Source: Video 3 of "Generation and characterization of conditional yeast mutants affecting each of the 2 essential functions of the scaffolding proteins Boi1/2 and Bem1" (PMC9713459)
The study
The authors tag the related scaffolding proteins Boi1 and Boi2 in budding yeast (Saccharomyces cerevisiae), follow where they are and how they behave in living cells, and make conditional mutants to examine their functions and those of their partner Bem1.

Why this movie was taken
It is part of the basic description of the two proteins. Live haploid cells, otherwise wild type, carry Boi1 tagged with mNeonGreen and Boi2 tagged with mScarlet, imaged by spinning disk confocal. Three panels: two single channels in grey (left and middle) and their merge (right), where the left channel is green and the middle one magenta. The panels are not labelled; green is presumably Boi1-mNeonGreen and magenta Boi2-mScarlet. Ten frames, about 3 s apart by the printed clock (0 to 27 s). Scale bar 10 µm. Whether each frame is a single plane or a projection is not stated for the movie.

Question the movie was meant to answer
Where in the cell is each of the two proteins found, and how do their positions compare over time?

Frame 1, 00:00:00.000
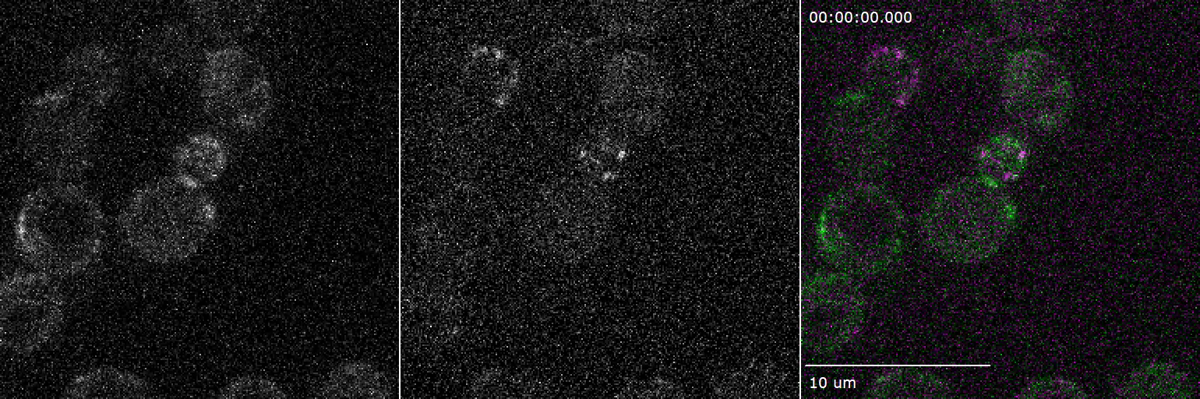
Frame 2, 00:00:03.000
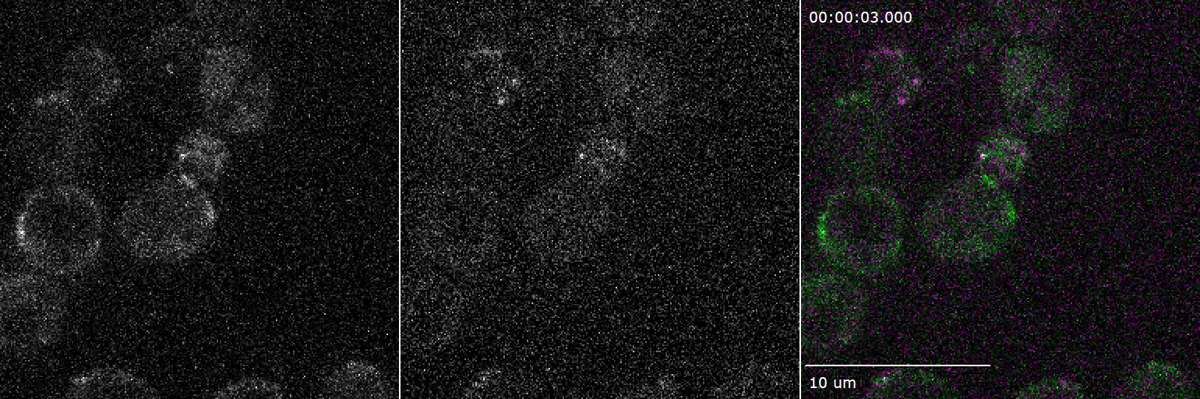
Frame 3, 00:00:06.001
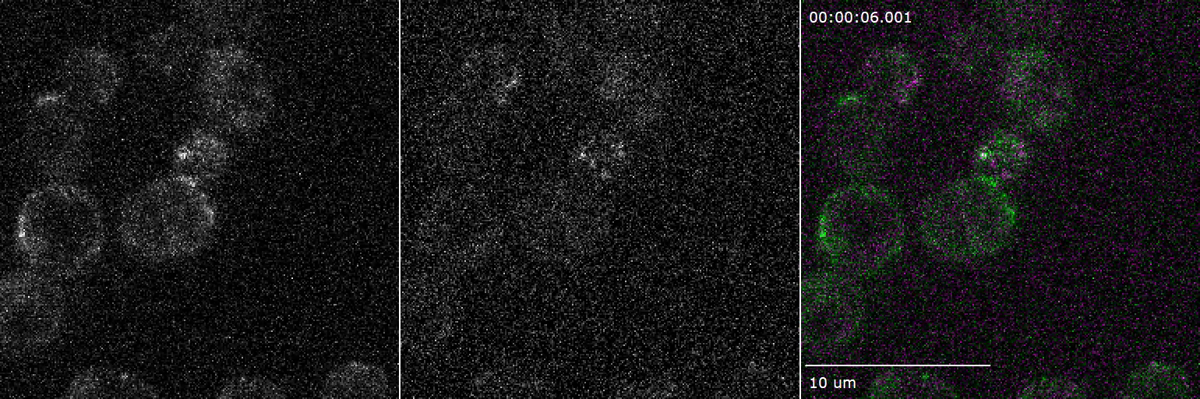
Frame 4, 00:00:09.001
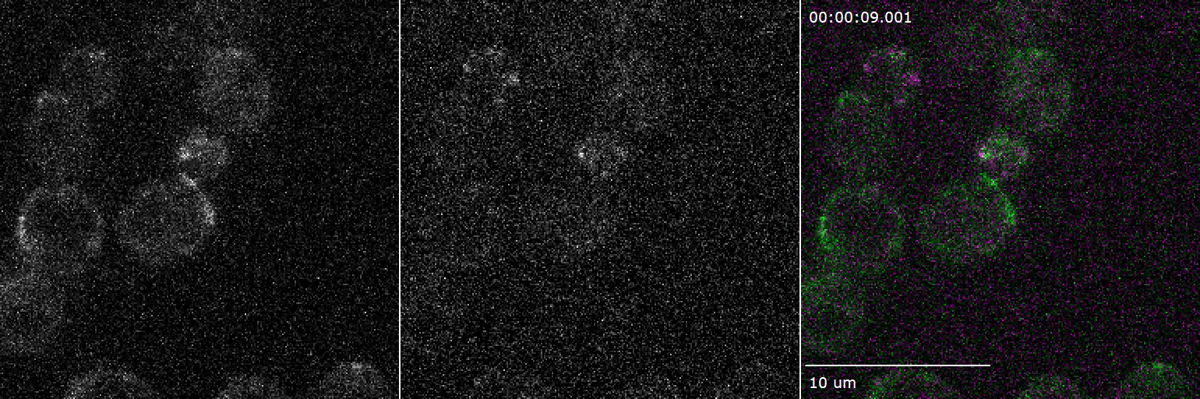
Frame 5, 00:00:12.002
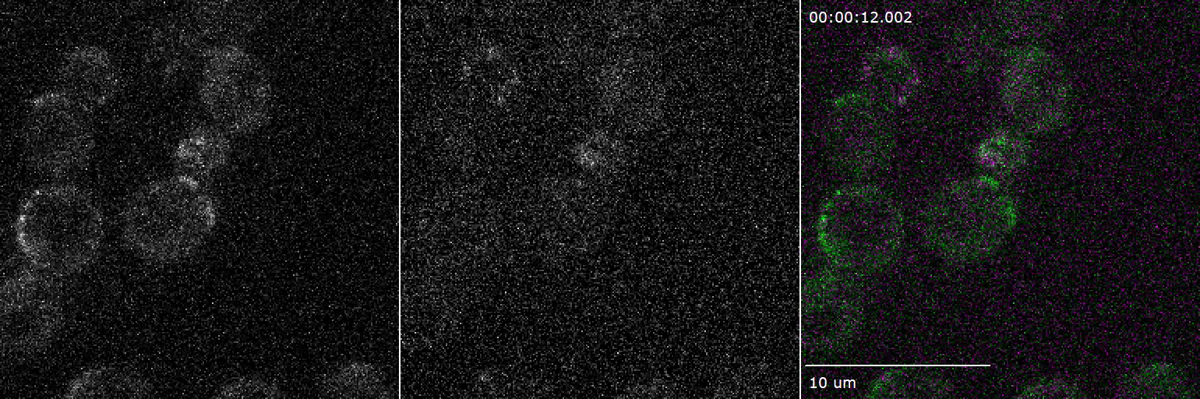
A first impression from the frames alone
Boi1 and Boi2 divide up by domain type: large lasting domains are Boi1-rich, small-cell clusters are Boi2-rich. Frames: the brightest Boi1 domains (junction, mother's patch, cap) have no clear Boi2. The other small cell's flanks have clear Boi2 with Boi1 near the detection limit. Because the mismatch runs both ways, leakage between channels or a single brightness scale cannot explain it. Knowledge: Boi1 and Boi2 share an essential function and are usually treated as largely redundant. Inference: the Boi2:Boi1 ratio may depend on cell-cycle stage or domain type, with Boi2 favoured in small growing cells and Boi1 at old-neck or new polarity sites. Boi2 is dim and bleaches, so its absence is not proven.

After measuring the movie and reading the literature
Boi1 marks large-cell cortex where Boi2 is weak
In this short yeast movie, four bright lasting Boi1 areas on three large cells carry little or none of the near-interchangeable protein Boi2, while one of two small cells is rich in Boi2 and the other has both.

The decisive tests (tag swap, single-tag bleed-through control, neck marker, whole cycles) cannot be run on these files, and the two indirect ones available came out against a strict split.

Boi1 and Boi2 share an essential job. The first reader proposed that they divide up by domain type. I checked the pixels first.

Half of the observation holds well. All four named Boi1 areas, on three large cells, last 27 s with Boi1 37 to 49 grey levels above the local cell body; Boi2 there is -2, -5, +3 and +8. The pattern is already present in frames 1-4, so bleaching does not make it. The other half holds in one of two small cells: cell 2 has Boi2 +45 against Boi1 +17 at its lower spot and +24 against +4 on its left, whereas cell 1 has both at similar levels. Even cell 2's top gains Boi1 during the movie. Two further cells, cut by the lower edge, have Boi1 rims with Boi2 peaks nearby, against a general rule.

'Domain type' is therefore too strong. With the same green tag, Boi2 is as striking as Boi1 at the neck before cytokinesis. Confinement fits better, but only in degree. In Video 4 a mother has two faint Boi2 patches, 23 to 30% of bright bud patches, with little in the Sec4 channel; in Video 1 a large cell has hardly any Boi1 patch. Fig. 1i shows a similar layout in one cell, with Boi2 specks near the junction. Boi1 collars and crescents on large sec4-8 cells at permissive temperature support the reading by eye, while some larger cells there have Boi2 spots.

What is seen is a low Boi2:Boi1 ratio in four domains. What is untested is why. Timing is almost as likely as confinement: a 27 s view cannot tell a place that Boi2 never visits from one it has not reached or has left. That the small cells are buds is inferred from size and contact.

The authors cite this movie for separate and shared patches, describe them in the bud, and leave arrival order open. They give no ratio by domain. They also say depolarised Boi1 patches in mothers were never seen in wild type. The large-cell domains here raise a question about that, but do not refute it. Older localisation papers could not be read.

Verdict: a real local difference that extends what the paper reports, with modest interest and an open cause.

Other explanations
1. Stage or timing: each domain caught when only Boi1 is present; about 35%. For: both reach the neck in single-tag figures; the source says either may arrive first; a 27 s movie cannot exclude it; small cell 2's top changes its ratio in seconds. Against: nothing decisive. 
2. Boi2-mScarlet too dim to show at a lower but real mother level: about 10%. For: S4's mother level (23-30% of bright bud patches) predicts only +6 to +10 here, which the crescent's +8 matches. Against: neck and mother's patch lie below it; bud-like ratios are excluded, already in frames 1-4. 
3. Tag effect or mislocalisation in the doubly tagged strain: about 10%. For: the paper calls depolarised Boi1 patches in mothers 'never observed in wildtype'. Against: collars on large cells in Boi1-mNG sec4-8 at 26C, though that is a mutant. 
4. Bleed-through, offset or different focal planes: about 5%. Against: mismatch runs both ways in one field. Plane or projection is unstated and there is no single-tag control.

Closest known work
Nearest opened: PMC9713459 (source). Same strain and movie, separate and shared Boi1/Boi2 patches reported in the bud. Left as new: per-domain numbers and the Boi2-poor Boi1 domains on 3 large cells. 
PMC3681933 (opened in passages; Msb1, a Boi1/Boi2 binder): Msb1 moves from bud cortex to neck and leaves a remnant in both cells; the passages read do not compare Boi1 with Boi2. 
PMC9671497 (title and opening only): high-resolution secretory timeline; probably the Gingras et al. 2022 that the source cites for patch lifetimes, not verified. 
PMC3730058 (opening only): mother/daughter cortical domains through Cdc42 and septins. 
Hallett 2002, Kustermann 2017, Masgrau 2017 and Glomb 2020, cited by the source, were not found in six searches and not read; an earlier report there is possible.

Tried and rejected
Bleaching (already absent in frames 1-4). Leakage alone (ratios differ both ways), though no single-tag control exists. Misregistration (merge agrees within 1 px, round-cell offset 1-2 px; no Boi2 peak within 8 px of cap or mother's patch; the neck window reaches a small-cell Boi2 spot, the crescent window has a Boi2 peak of 45). Strict Boi2 exclusion from large cells: rejected by S4 and the crescent. Neck as a Boi1-only domain: rejected by single-tag figures. 'Small cells are Boi2-rich' as a general rule: rejected, 1 of 2. Pixel correlations (0.46 mothers, 0.55 buds) are positive, against a clean split, but mostly reflect cell versus background. Scripts in checks failed and were rerun.

